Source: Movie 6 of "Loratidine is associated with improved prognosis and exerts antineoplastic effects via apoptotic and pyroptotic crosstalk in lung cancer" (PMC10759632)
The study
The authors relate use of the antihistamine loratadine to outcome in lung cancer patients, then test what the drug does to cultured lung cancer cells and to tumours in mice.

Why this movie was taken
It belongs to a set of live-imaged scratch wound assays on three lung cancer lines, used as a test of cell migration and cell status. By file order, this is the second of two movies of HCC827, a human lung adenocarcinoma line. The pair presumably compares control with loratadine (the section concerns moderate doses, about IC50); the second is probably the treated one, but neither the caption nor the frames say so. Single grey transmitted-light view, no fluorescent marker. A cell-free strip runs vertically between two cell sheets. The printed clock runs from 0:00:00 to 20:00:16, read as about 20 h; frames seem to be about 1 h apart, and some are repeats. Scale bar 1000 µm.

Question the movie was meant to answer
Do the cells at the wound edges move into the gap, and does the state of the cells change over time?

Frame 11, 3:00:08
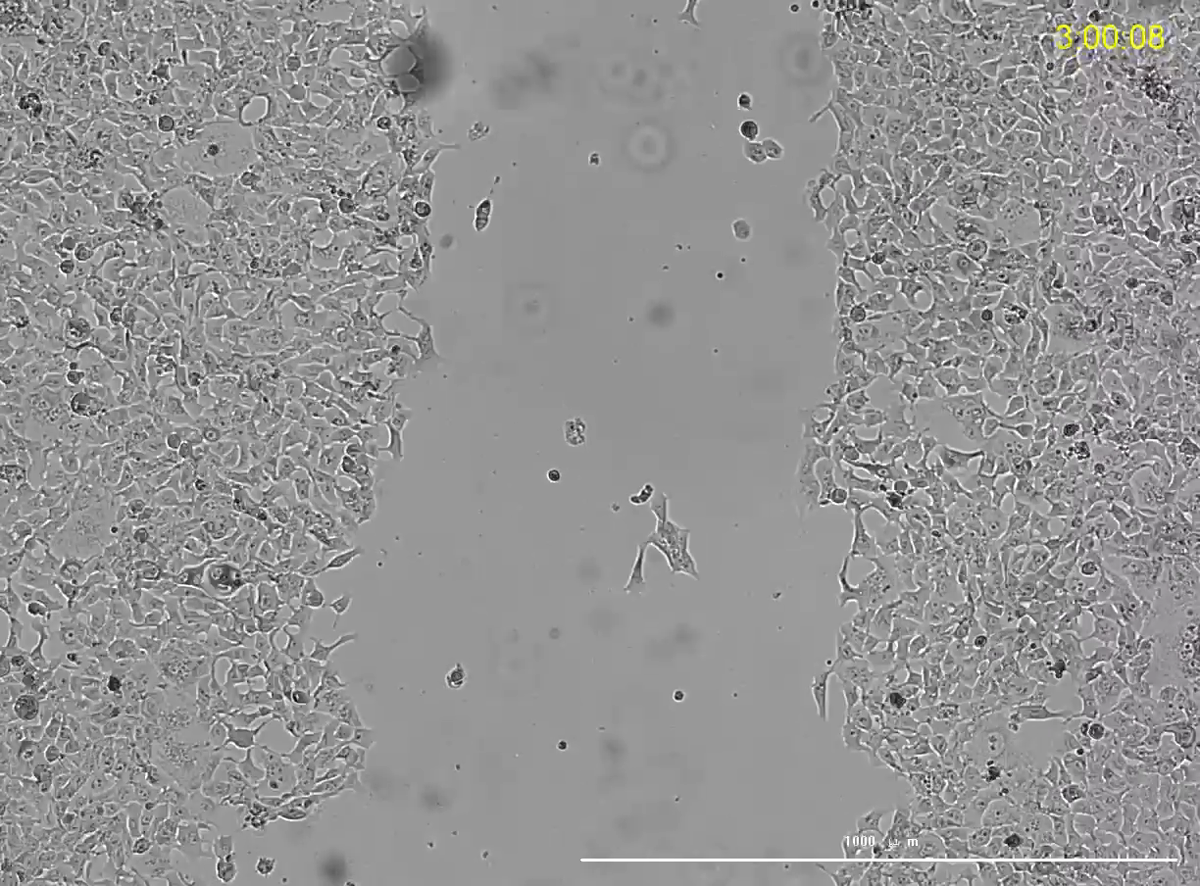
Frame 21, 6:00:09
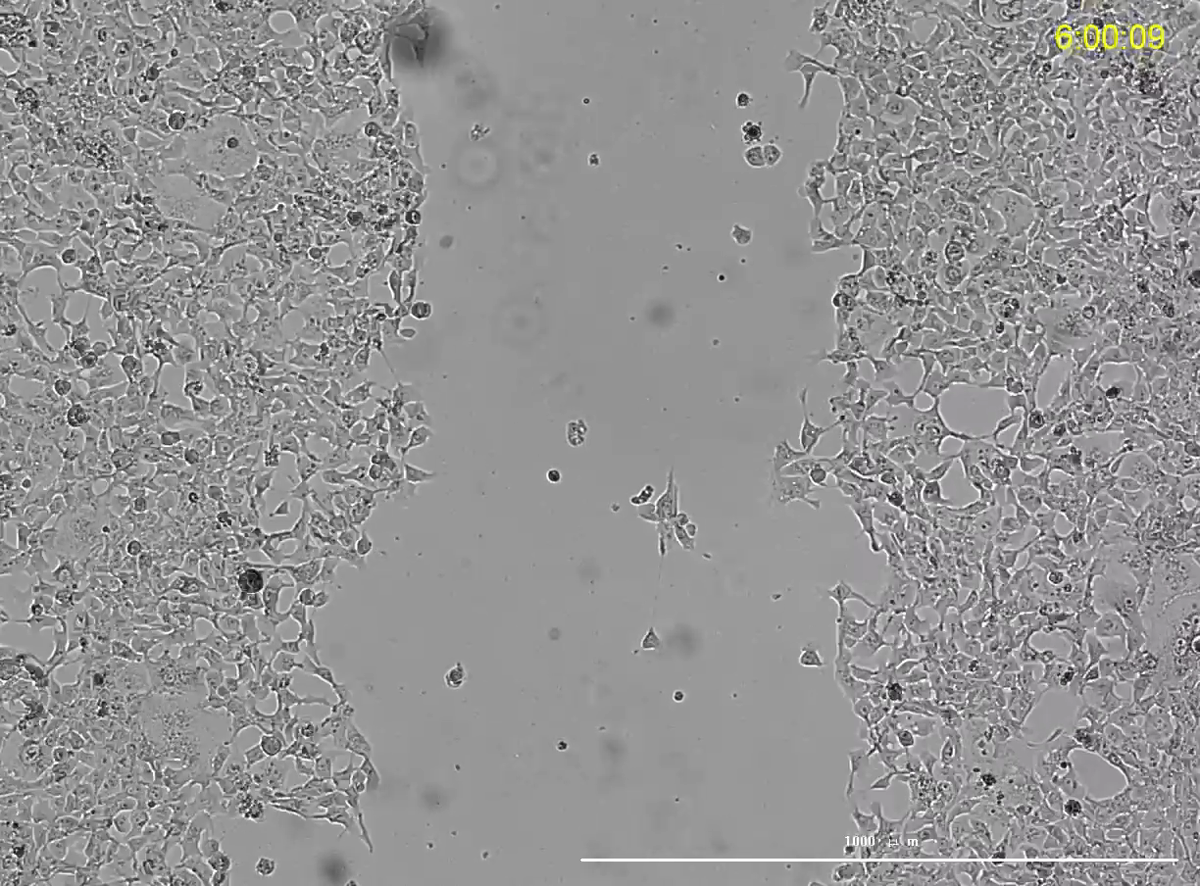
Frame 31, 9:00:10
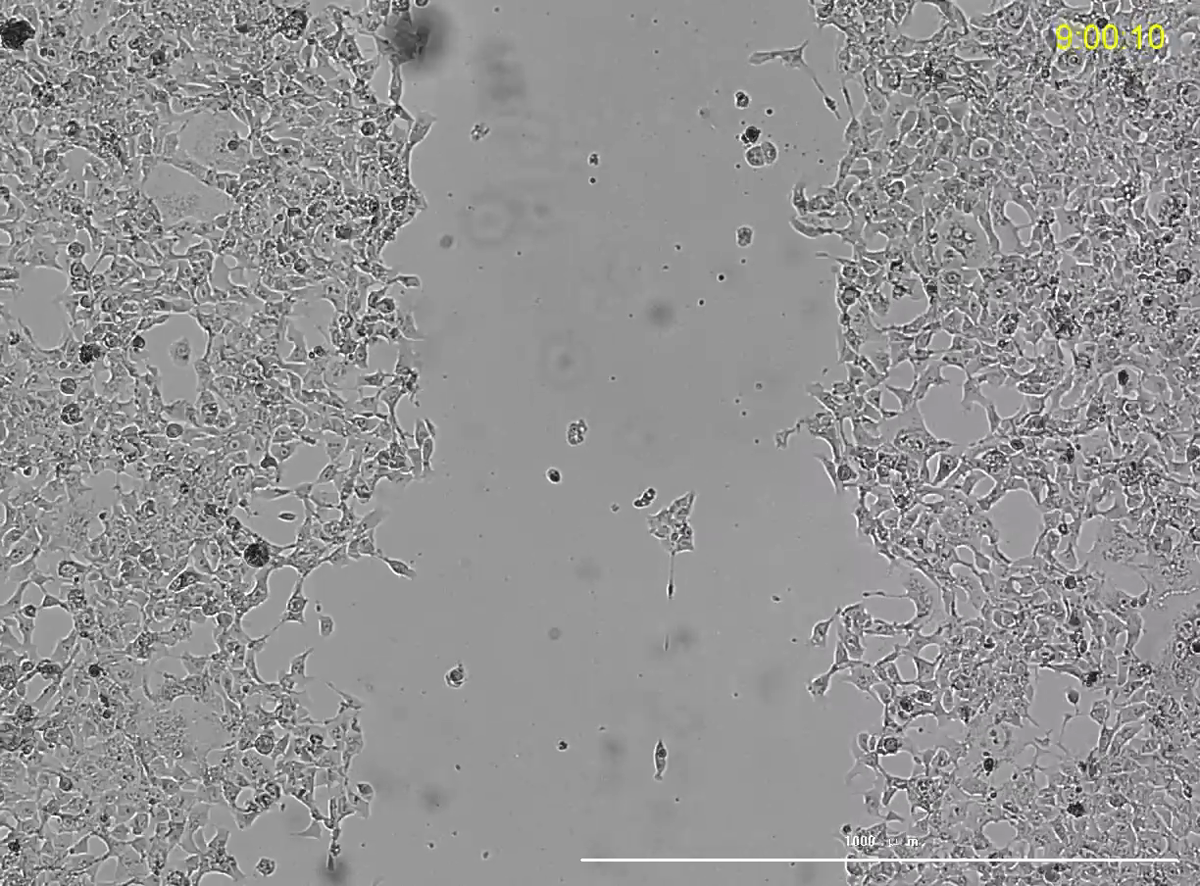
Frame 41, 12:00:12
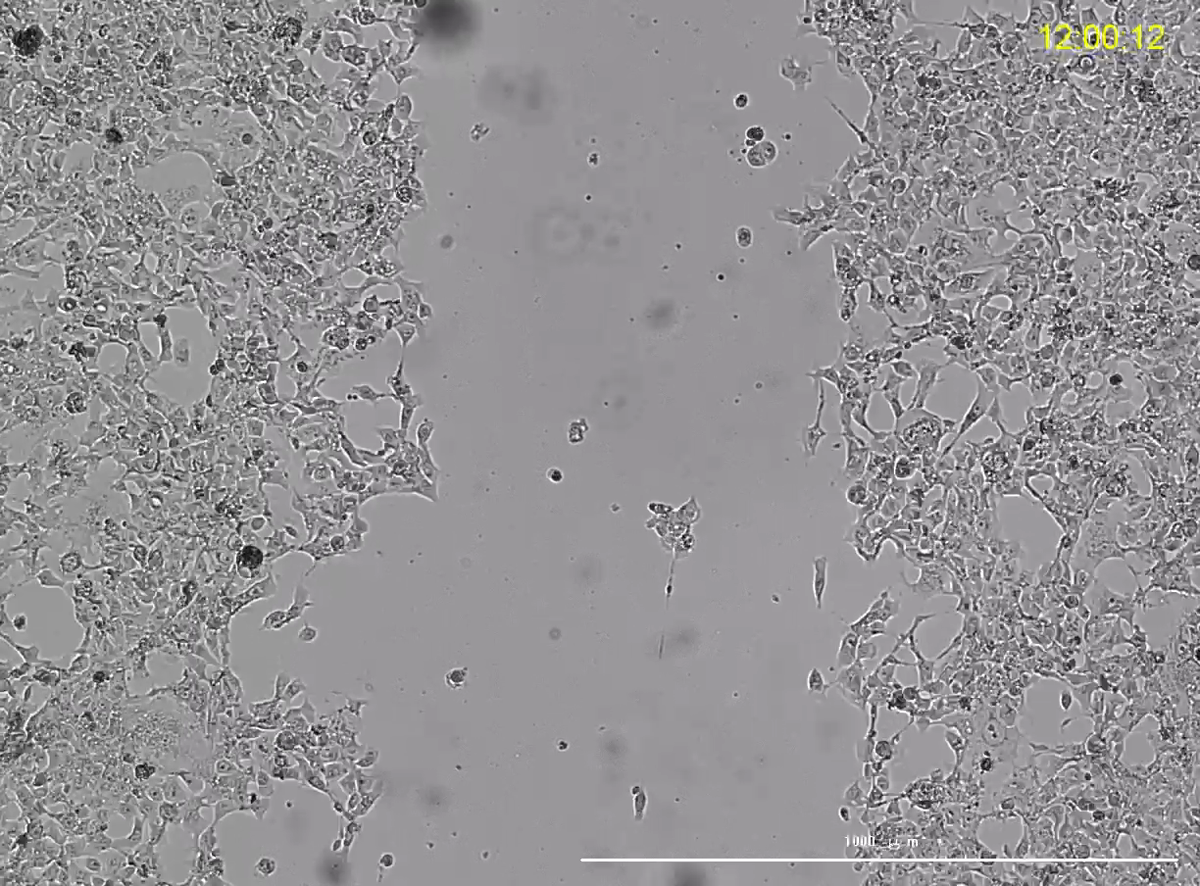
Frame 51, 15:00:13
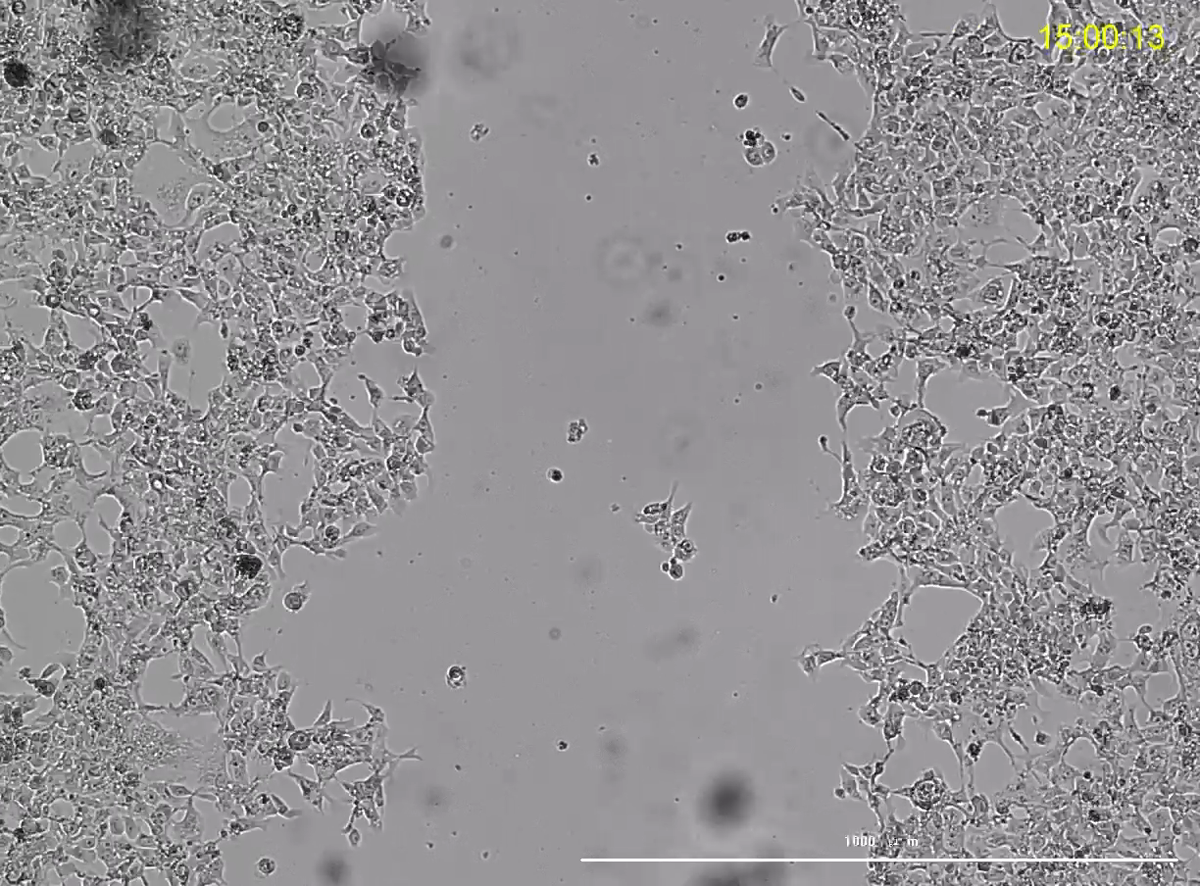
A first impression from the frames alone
Order of events: loosening and holes come hours before the steep rise in granularity. Seen: cells are angular with small spaces by 3 h and the sheets are perforated by 6 h, while the refractile specks rise most steeply after about 14 h. Inference: the mechanical change is not simply a late consequence of visible cell stress or death. An early effect on junctions, adhesion or contractility may come first, with vesicles or blebs following, perhaps because contracted cells lose matrix attachment. The treatment is not stated in the movie, so a drug cause is unproven.

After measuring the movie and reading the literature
Drugged cell sheet perforates; what starts it unclear
In one movie of lung cancer cells given loratadine, holes in the sheet grow from about 5 hours and dense graininess comes mainly after about 13 hours, but fainter graininess rises alongside the holes and no region-by-region order is found, so the movie does not show that a mechanical change comes first.

The tests that would show what comes first (death, lysosome and adhesion markers, inhibitors) cannot be run on these frames, and the test that could be run, local order, was undecided: of 11 blocks with a measurable lag, holes led in 6, tied in 1 and spots led in 4.

What is seen is one treated HCC827 field against one control. Fig. 2J labels the perforated row M-LOR. Only 21 of 70 frames are distinct, one per hour. After existing gaps close, holes grow from 1.5% of the sheet at 2 h to 2.7% at 5 h, 5.7% at 9 h and 11.5% at 20 h; the control stays at 0.8-3.5%. Some patches are flat cells, not bare surface. Strong granules steepen after 13 h, from 3.2 to 8.6 per 10^4 µm², though the 17-18 h step also appears in the control and is partly imaging. To that extent the first reader was right: perforation is visible well before dense graininess.

The stronger reading, that holes come before any granule change, is not supported. Strong spots already exceed the control at 2-5 h, and weaker spots rise level with, before or after holes depending on the correction. Blocks without holes gain as many. A caution cuts the other way: the detector catches some cell borders, and edge contrast rises by 2-3 h, so early spots may partly be loosening. Nor is early loosening clear-cut, since small spaces at 1-3 h are as common in the control.

The wound edge gives a plainer sign. Both wounds narrow by about 150 µm in 3 h; the treated one is slower in the third hour (32 against 44 µm) and stalls by 4-5 h, as holes begin to grow, while the control reaches 316 µm.

Neither of the 2 other treated lines shows holes first, but focus swings, and A549 was not confluent. In PC9 the drug differs from its control only by 17-24 h.

Cause is untested. This drug class acts on lysosomes rapidly, and z-VAD did not stop A549 death with related antihistamines, whereas the source reports partial caspase inhibition of M-loratadine apoptosis. A caspase inhibitor that left the holes would therefore not prove mechanics first. The paper shows the net-like end state in Fig. 2J; what is left as new is its hourly course in one field. I take it as an ordinary drug-toxicity response, with a primary mechanical effect possible but not shown.

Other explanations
1. Adhesion, junctions or contractility hit first, granules a consequence (about 20%). For: holes grow from 5 h, strong spots steepen after 13 h. Against: weaker spots rise with the holes; blocks without holes gain as many; 0 of 2 other treated lines show it.
2. Toxicity or lysosomal stress first, retraction a consequence (about 40%). For: known early lysosomal action of the class; strong-spot excess over control by 2-5 h. Against: that early excess may be border contrast; no marker.
3. Parallel effects of one drug (about 40%). For: no local coupling in 27 blocks. Against: hourly sampling and 27 blocks in one field is weak evidence.
These three shares concern causal order. Separately:
4. Focus or display change as the whole cause (under 5%). For: shared 17-18 h step. Against: the control otherwise stays flat.
5. Ordinary scratch or medium-change response: may explain small spaces at 1-3 h, which the control also has, but not the holes.

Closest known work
Nearest: PMC10759632 (source, opened in part): the same experiment, net-like end state in Fig. 2J. Left as new: only the hourly course (edge stall, hole growth, late dense granules) in one HCC827 field. PMC4972561 (opened, passages): cytotoxic antihistamines of this class cause lysosomal leakage in A549, H1299 and H661, and z-VAD did not prevent A549 death at 48 h; the passages do not show whether loratadine was in that panel. No sheet mechanics in the passages read. PMC9989825 (opened, passages; abstract): lysosomal pH change precedes leakage; no sheet retraction in the passages read. PMC5643381 (not opened, abstract): a herbal formula lowers adhesion, rounds cells and induces death. Searches 26, 27, 31, 32 and 38 returned no paper on loratadine opening holes in an epithelial sheet; that is not proof of absence.

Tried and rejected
Corrected on checking: my first report said spots led in 3 blocks; the list in a check shows 4. It also said the gap stayed at 730-770 µm (715-768), called the A549 and PC9 evidence cleaner than it is, and treated the early spot rise as certain granules. A first spot measure (LoG maxima) counted border halos and was replaced by a roundness filter, which still catches some borders. The small-space count did not separate treated from control. Checks failed or returned nothing, except the scale bar in 15. Times for movies 1-4 in a check are approximate (frame number / 3.37).

